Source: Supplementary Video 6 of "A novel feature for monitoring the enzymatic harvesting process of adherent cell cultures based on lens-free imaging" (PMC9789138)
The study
The authors grow human periosteum-derived mesenchymal stem cells from seven donors in 6-well plates, add the enzyme solution TrypLE Express, and film the cells with a lens-free microscope inside a 37 °C incubator, to develop an automatic image measure of detachment.

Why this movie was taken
It is a visual check of the time chosen for stopping the enzyme. Cells are from donor 6, cultured for 7 days, with undiluted TrypLE. There is no fluorescent label. Left: reconstructed phase image (comparable to phase contrast). Middle: reconstructed intensity image (comparable to bright field) of the same field, in which the authors use bright regions as the sign of detached cells. Right: plot of the percentage of detached cell regions against harvesting time, 0-20 min; the green line is the 92.5% threshold. Image titles are black and turn green if the threshold is reached. One image every 20 s for about 20 min; reference images were taken before enzyme was added. No scale bar.

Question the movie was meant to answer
How do the cells respond to the enzyme over time, and does the threshold mark a sensible moment to stop it?

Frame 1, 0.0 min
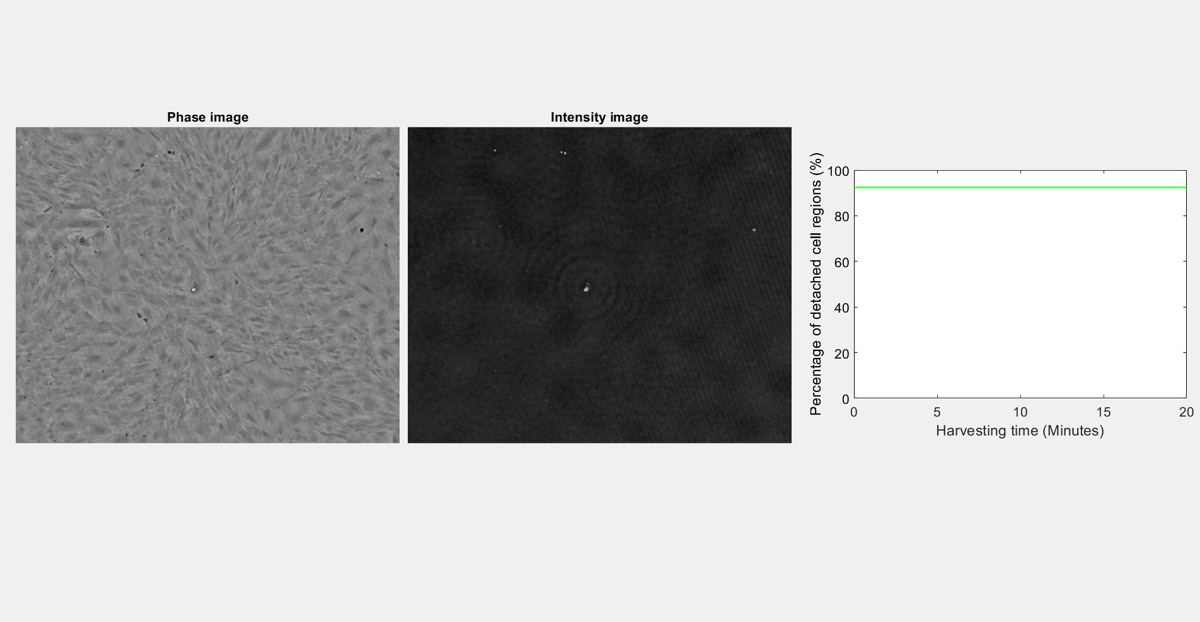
These periosteum-derived mesenchymal stem cells live as a sheet stretched over the plastic. In adherent cells like these, integrins clustered in focal adhesions grip a layer of fibronectin, collagen and other matrix, while actin-myosin cables pull against those anchors and hold each cell flat and elongated; cadherins tie neighbours together. TrypLE, a recombinant trypsin-like protease, cuts exposed proteins after lysine and arginine, and the chelator in its usual formulation withdraws the calcium that cadherins and integrins need. As anchors fail, unopposed cortical tension should pull each cell into a ball. The experiment asks how quickly and evenly this happens across the sheet, and when it is complete enough to stop the enzyme, since longer digestion can strip surface proteins and harm cells.

At present the sheet is intact. After seven days the cells are essentially confluent, and spindle-shaped bodies align with their neighbours in sweeping streams, as crowded fibroblast-like cells commonly do. Flat cells bend little light, so they almost vanish in the intensity image. The few bright specks are probably already rounded or dead cells, or debris, not a response to enzyme. No detachment value is plotted yet, so this frame serves as the attached baseline.

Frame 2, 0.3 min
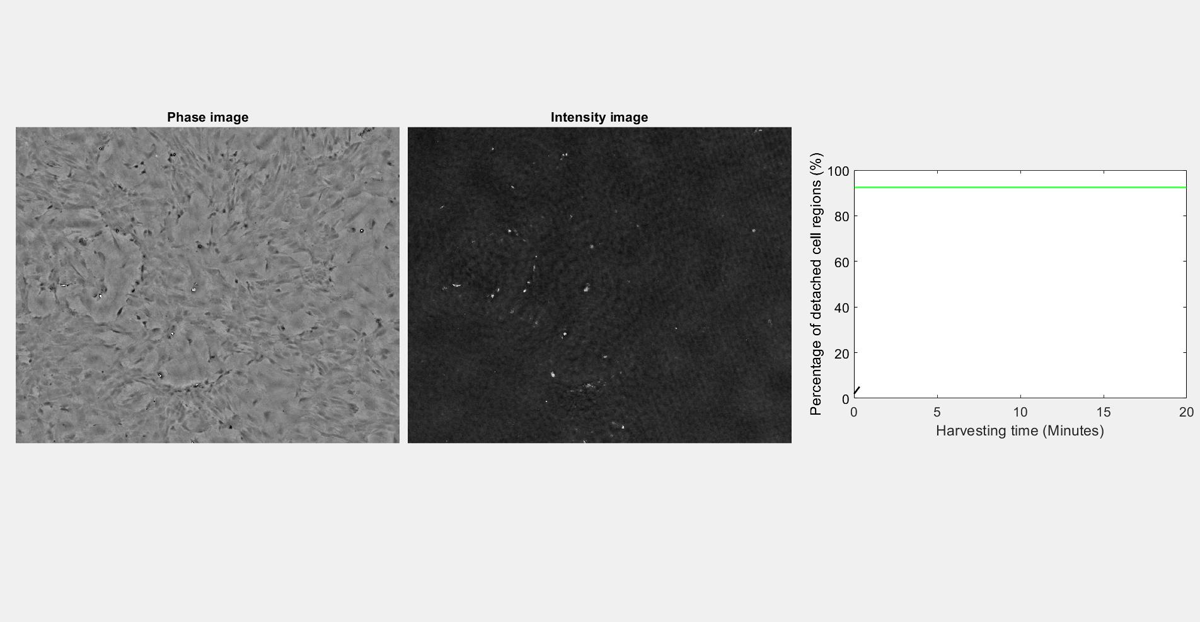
The sheet is starting to open. Two smooth patches, where spindle cells were packed at 0.0 min, have lost most of that texture, and compact, rounding cells now bead their curved rims. Only faint, broad cells and a few dark ones remain inside. The likeliest reading is that cells have let go there and drawn back to the rims, probably an upper layer, since the patches do not yet look like bare plastic. Elsewhere outlines are crisper, as expected if margins are pulling in, but most cells keep their elongated shape and exact position. The plotted detached fraction is still only about 2–5%.

Calcium withdrawal and the first cuts in exposed adhesion proteins probably let actomyosin tension open the weakest places first. Why these places yield first is a guess: uneven anchoring or locally higher tension would both do it. Some of the new bright spots could be loose cells or debris moved by fluid exchange. Handling alone is a weaker explanation, because a companion culture from another donor given diluted enzyme shows almost no change at this time. As the baseline predates the enzyme, the change need not have taken only 20 s.

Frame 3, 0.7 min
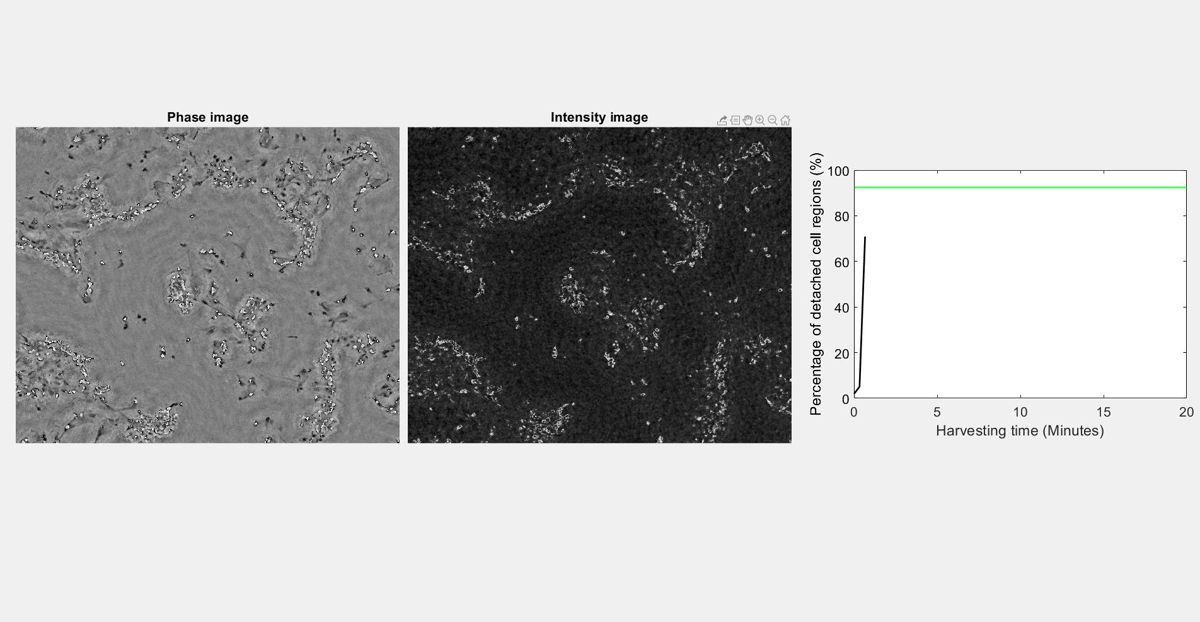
The sheet has torn open and drawn back from much of the plastic. Featureless, apparently bare areas now separate curved bands and islands of crowded, rounded cells, which refract strongly enough to light up the intensity image. The plotted detached fraction has jumped from about 5% to 70%. Scattered spindle-shaped cells remain dark in phase and are probably still anchored.

Cells that rounded independently would leave balls spread evenly over the field, and that is what a companion culture from donor 1, also seven days old in undiluted enzyme, does. Gathering into bands suggests instead that in this sheet cell-substrate anchors failed before cadherins and the cell-made matrix linking neighbours, so pooled actomyosin tension pulled whole stretches back together. Fluid shear from adding enzyme could also have peeled or swept cells away, and individual cells cannot be followed across this jump.

The collapse looks abrupt for 20 s, so the enzyme was probably already acting when the first patches opened at 0.3 min. Feedback may add to the speed: in HeLa cells, partial loss of adhesion triggers actomyosin contraction that speeds further loss [PMC10165398].

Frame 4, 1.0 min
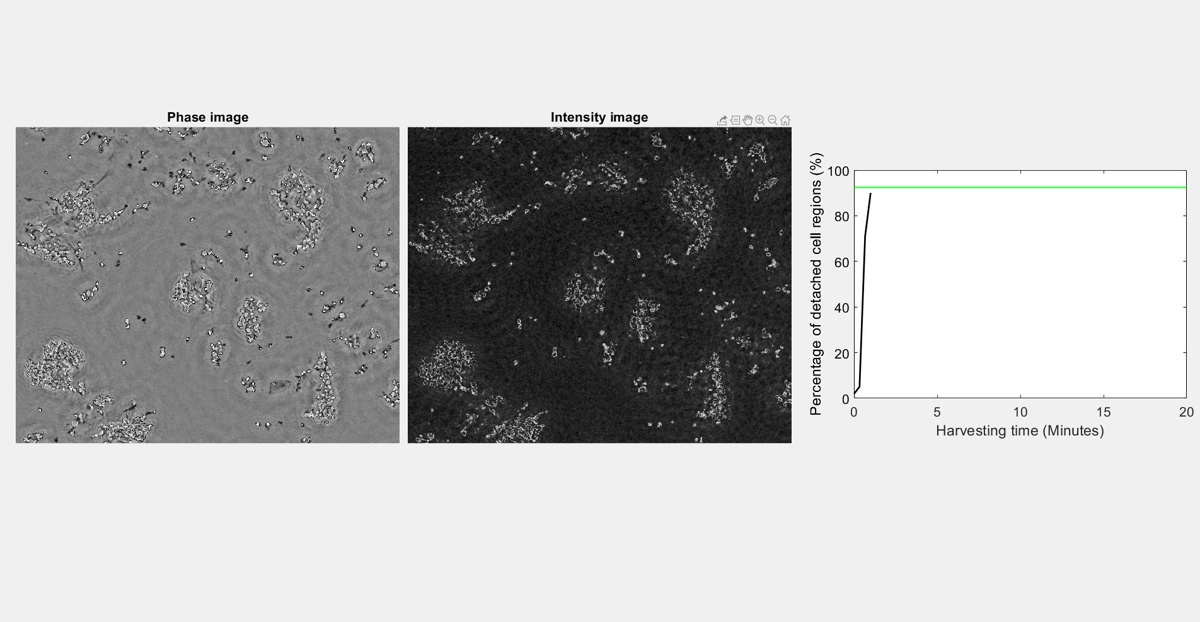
The remaining patches of sheet are drawing in and rounding up. At 0.7 min several had a dense rim of rounded cells around an interior of sparser, often spindle-shaped ones; now cells crowd throughout compact islands, most clearly in the lower-left patch, which has pulled in to a nearly round mass. Most of the scattered spindle cells have also rounded or gone. The bands I described earlier were therefore, at least in part, the retracting edges of patches whose interiors were still anchored.

As the last adhesions fail, cortical tension probably rounds the cells while surviving cadherins or cell-made matrix hold them together. The bottom cluster shifts about four cell widths toward the lower-left patch, to which stretched cells joined it at 0.7 min, so tension is probably also pulling neighbouring patches toward each other. Many other islands and single cells stay near their former sites, which favours contraction over wholesale sweeping by fluid, though local currents may contribute.

The detached fraction rises more slowly, from about 70% to 90%, perhaps because few anchored cells remain. It is just under threshold, yet the cells are far from a single-cell suspension: losing the plastic and separating from neighbours are distinct steps.

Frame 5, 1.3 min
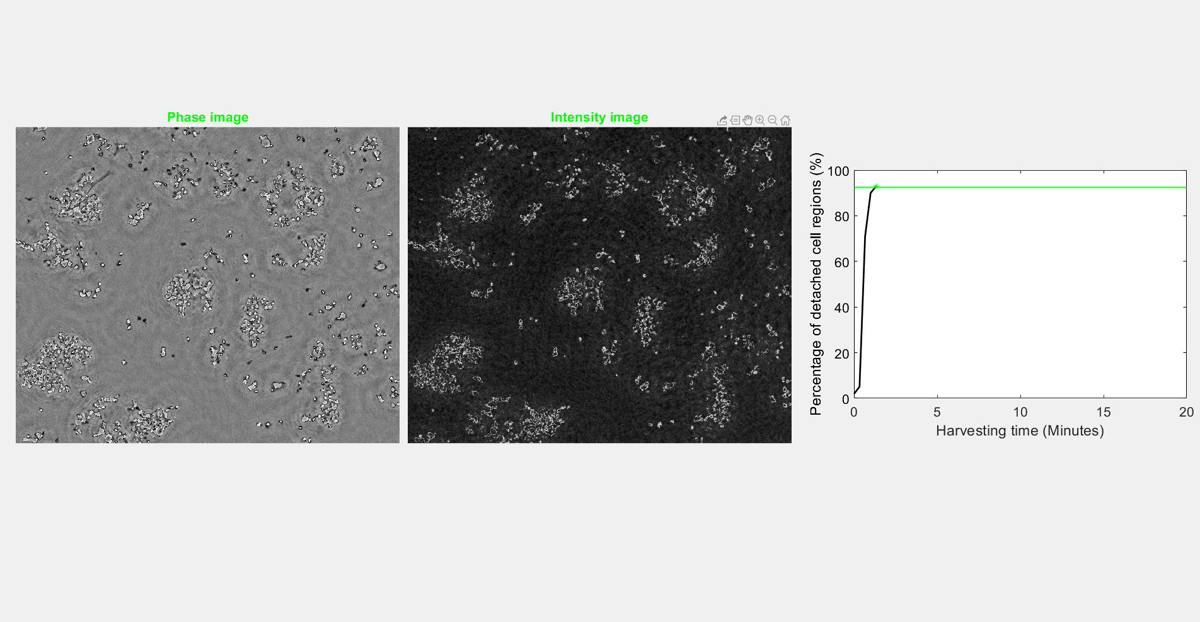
The remaining islands are now breaking into smaller, looser clusters, so links between neighbours seem to be giving way after the grip on the plastic. The arm trailing from the upper-left patch has parted, with a small clump left near its outer end; the long upper-right patch has split into a loose cluster and a separate crescent. The compact lower-left mass I described as drawing in has instead broadened into two lobes, and the bottom cluster, which had been drawn toward it, has moved back by about the same four cell widths. Tension between these two patches therefore seems to have been released.

Calcium loss and cutting of exposed cadherins and matrix probably weaken the links, and the bridges snap under residual tension, letting the pieces recoil. A local current could have pushed the bottom cluster instead, but many isolated cells hold position, arguing against uniform drift and suggesting that some rounded cells still rest on, or are tethered to, the plastic.

The detached fraction creeps from about 90% to 93%, crossing the threshold. Most cells have rounded, making this a plausible stopping point for attachment, but clumps persist and would probably need gentle pipetting to disperse.

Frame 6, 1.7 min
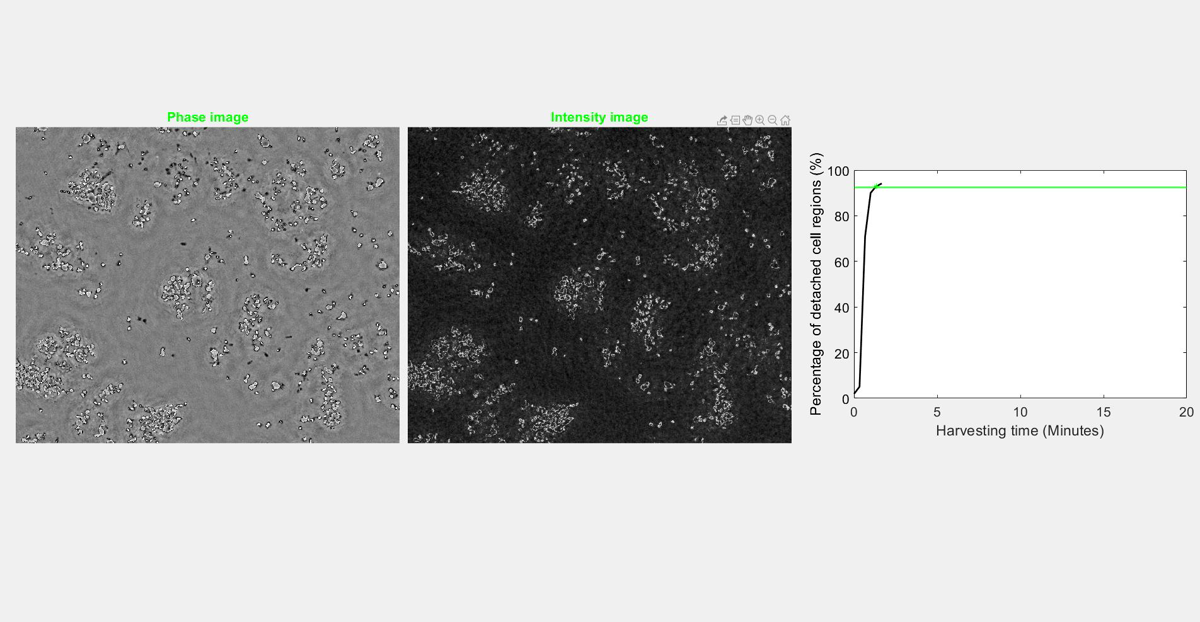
The cell clusters keep coming apart, and one is being moved bodily, while the rounding response levels off. The lower-left mass, two touching lobes at 1.3 min, has parted almost completely, leaving a cell-poor gap between the halves. In the loose upper-right cluster, gaps between cells have widened, and the central island has begun to open between its denser side and a short column of cells opposite.

The upper-left cluster has travelled about three cell widths as a unit. It moved toward the outer end of a thin, stretched cell that reaches out from it; that outer end has stayed put while the cell has shortened. The simplest reading is that this cell still grips the plastic and, as it contracts, reels in a cluster whose own anchors have gone. The small clump beside it and most single cells hardly move, so a general current is unlikely. The bottom cluster eases a little farther from the lower-left mass.

The detached fraction rises only from about 93% to 94–95%. Once most cells are already round, this measure has little left to register, although separation into single cells is still progressing.

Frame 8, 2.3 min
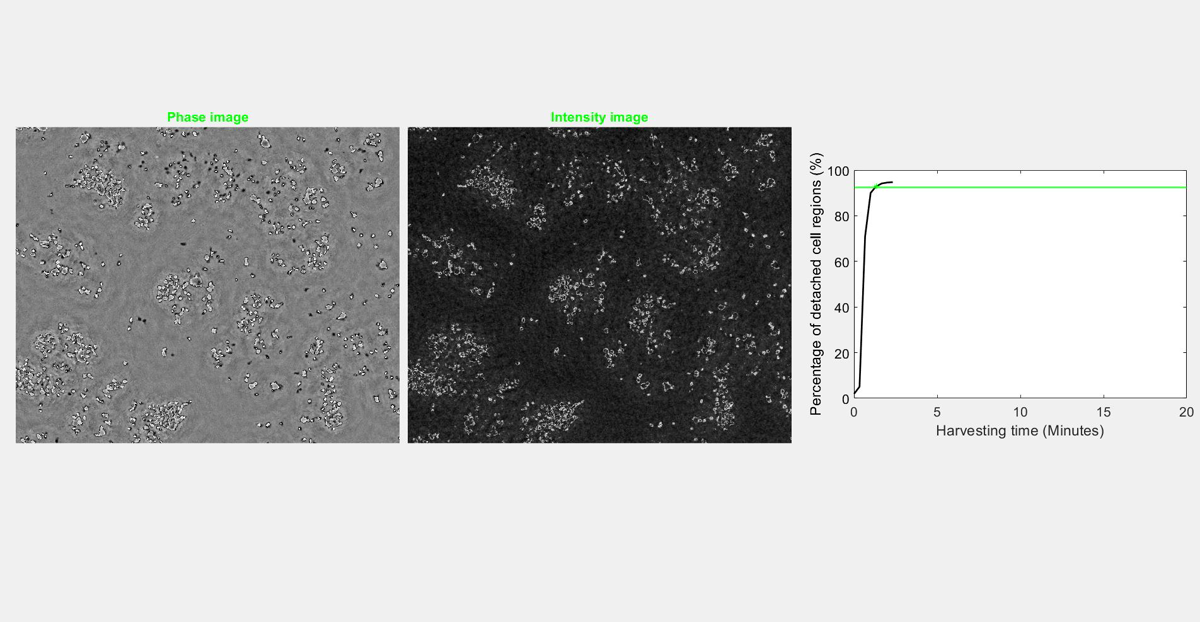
The clusters keep loosening, mainly by opening up in place, while the rounding response has nearly run its course. In the upper-right cluster and the crescent below it, cells sit farther apart than at 1.7 min, and the upper-left-edge patch has also become more open. The central island now shows clear gaps between a core of rounded cells and the looser cells beside it. The compact patches at upper left and bottom remain crowded, and the lower-left halves have not clearly moved farther apart, which suggests that neither half was still contracting strongly.

The upper-left cluster has advanced only another one or two cell widths and is coming to rest, and the stretched cell ahead of it is no longer seen. It has probably rounded up, leaving little to pull with.

Small local spacing changes without a shared direction fit weakening cadherin and matrix links, with gentle currents or residual cell motion nudging freed cells apart. Patches that resist may hold more matrix or be less accessible to enzyme, though this is a guess. Near the top, many rounded cells stay dark in phase, as they were at 1.7 min, so this is not a new change. The detached fraction only inches from about 94% to 95%.

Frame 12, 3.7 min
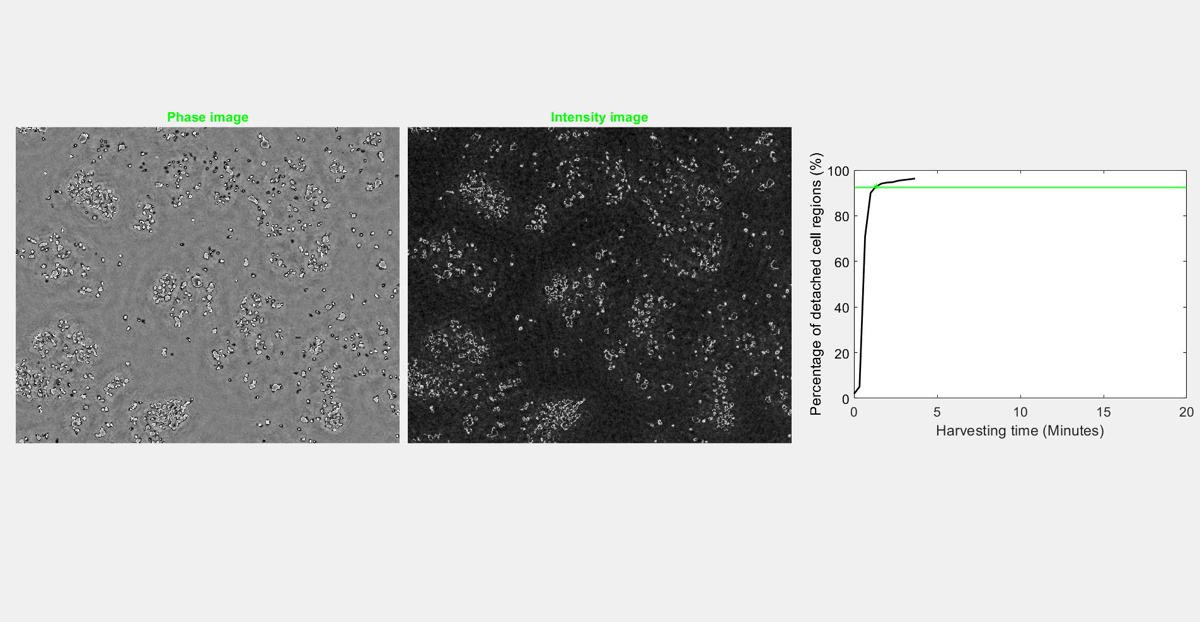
Most of the culture now rests as rounded cells and stable clusters, while the upper-left cluster behaves like a raft freed from the plastic. It stayed almost still until 3.0 min, then within 20 s jumped back by about two cell widths, against the direction in which it had been drawn earlier, with its long axis turning slightly steeper. Its cells stay packed together. Neighbouring clusters and isolated cells scarcely move, so this is not a drift of the whole field. A sudden reversal that then stops fits the loss of a last tether that had held the cluster forward, with recoil of whatever still joined it behind; a brief local current is the main alternative. Either way, surviving cell-made matrix, cadherins or plain contact keeps it whole.

The gap in the central island widens as its rounded core draws in and shifts slightly away from the looser cells beside it. The core may still be contracting, so residual tension may not be exhausted everywhere.

The detached fraction rises only from about 95% to 96–97%. More than two minutes past threshold, extra digestion has added little rounding, and several clusters remain undispersed.

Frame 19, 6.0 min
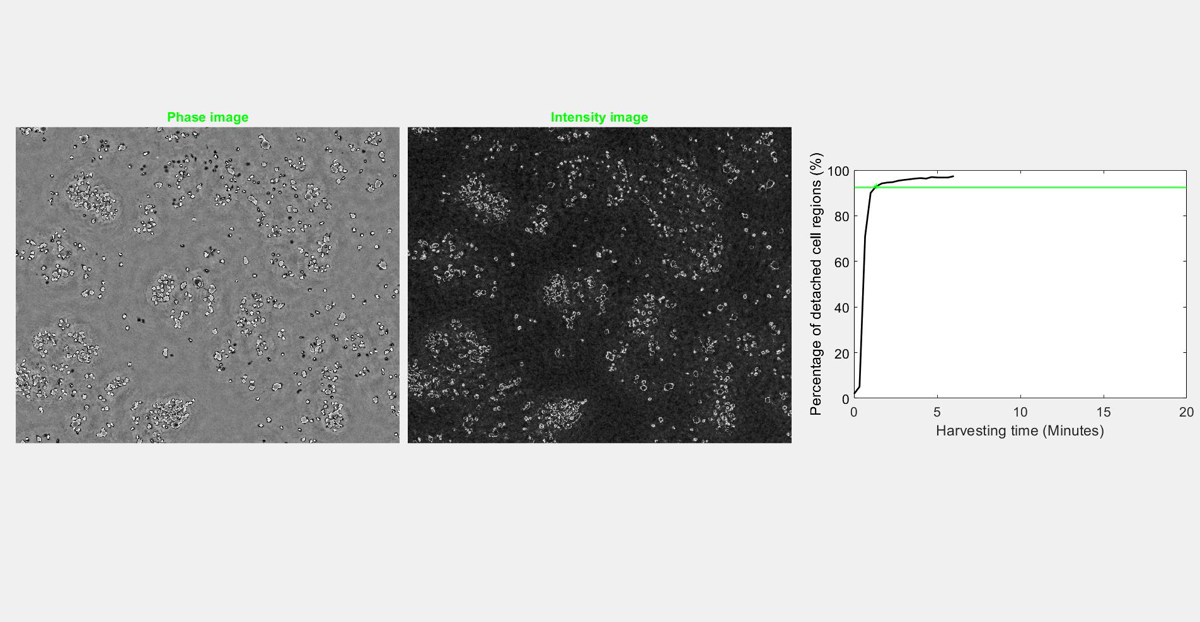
The harvest has settled into a plateau: nearly all cells have rounded, and extra digestion changes little that this field can show. Over more than two minutes the detached fraction edges from about 96–97% to 97–98%, while the main clusters keep their places and broad shapes.

The upper-left cluster, which I likened to a freed raft, now barely shifts or turns. Its earlier movement was therefore short-lived; it may have settled, or a few tethers may still hold it. The central island's tight core persists beside looser cells, with no clear sign of further contraction, so much of the stored actomyosin tension has probably been spent.

One slow change continues: fewer of the rounded cells now look dark in phase, roughly a sixth fewer than at 3.7 min. They may be rounding up the last little way or lifting off the plastic, though a slow focus change could look similar. Enzyme may also be trimming matrix and surface proteins invisibly, but the surviving clumps show that time in still fluid alone disperses them poorly. Residual matrix probably holds some together, although rounded cells may simply lie side by side; gentle pipetting would distinguish these.

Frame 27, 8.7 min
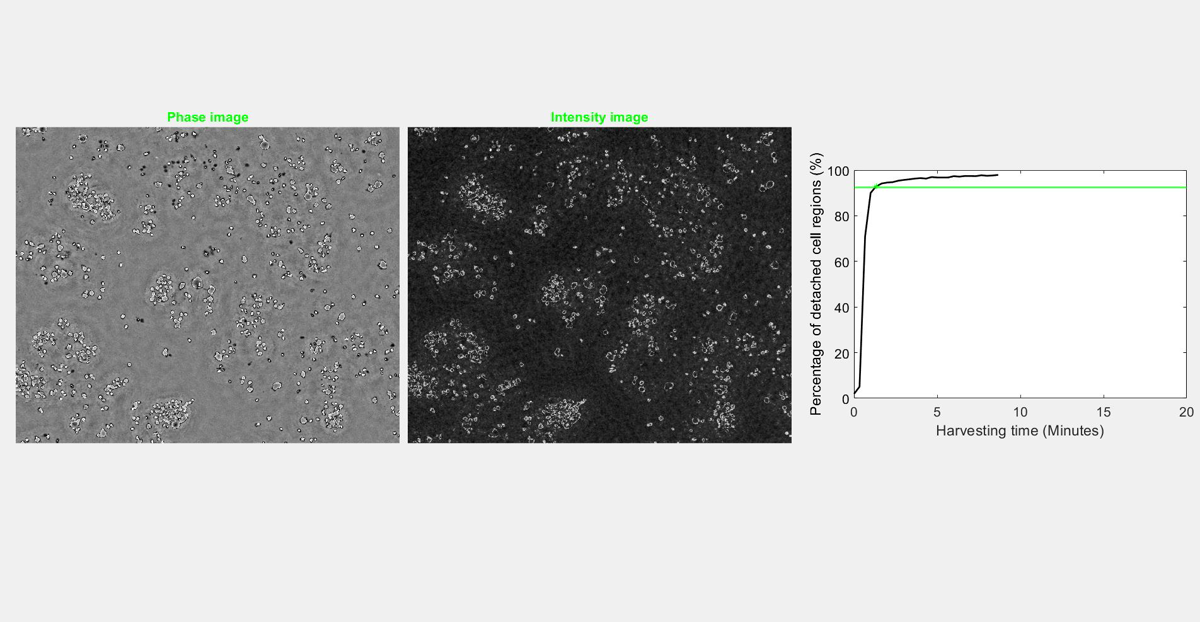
The culture stays on its plateau: rounded cells and surviving clusters keep their places, and the detached fraction creeps only to about 98%. The upper-left cluster hardly moves, and the central island keeps its tight core beside looser cells, so neither renewed contraction nor spontaneous dispersal is evident. With most adhesions already lost, tension has little left to pull against. The clumps may be held by matrix that resists the enzyme, or their cells may simply rest in contact in still fluid.

The number of rounded cells that look dark in phase keeps falling slowly, while they stay round and near their former positions. That is the opposite of re-attachment, which should bring flattening and spreading. It fits gradual completion of rounding, or a small change in height as last contacts give way.

More than seven minutes past threshold, the extra enzyme brings almost no gain in the plotted measure. Any continuing loss of surface proteins, or effect on viability, would be invisible here.

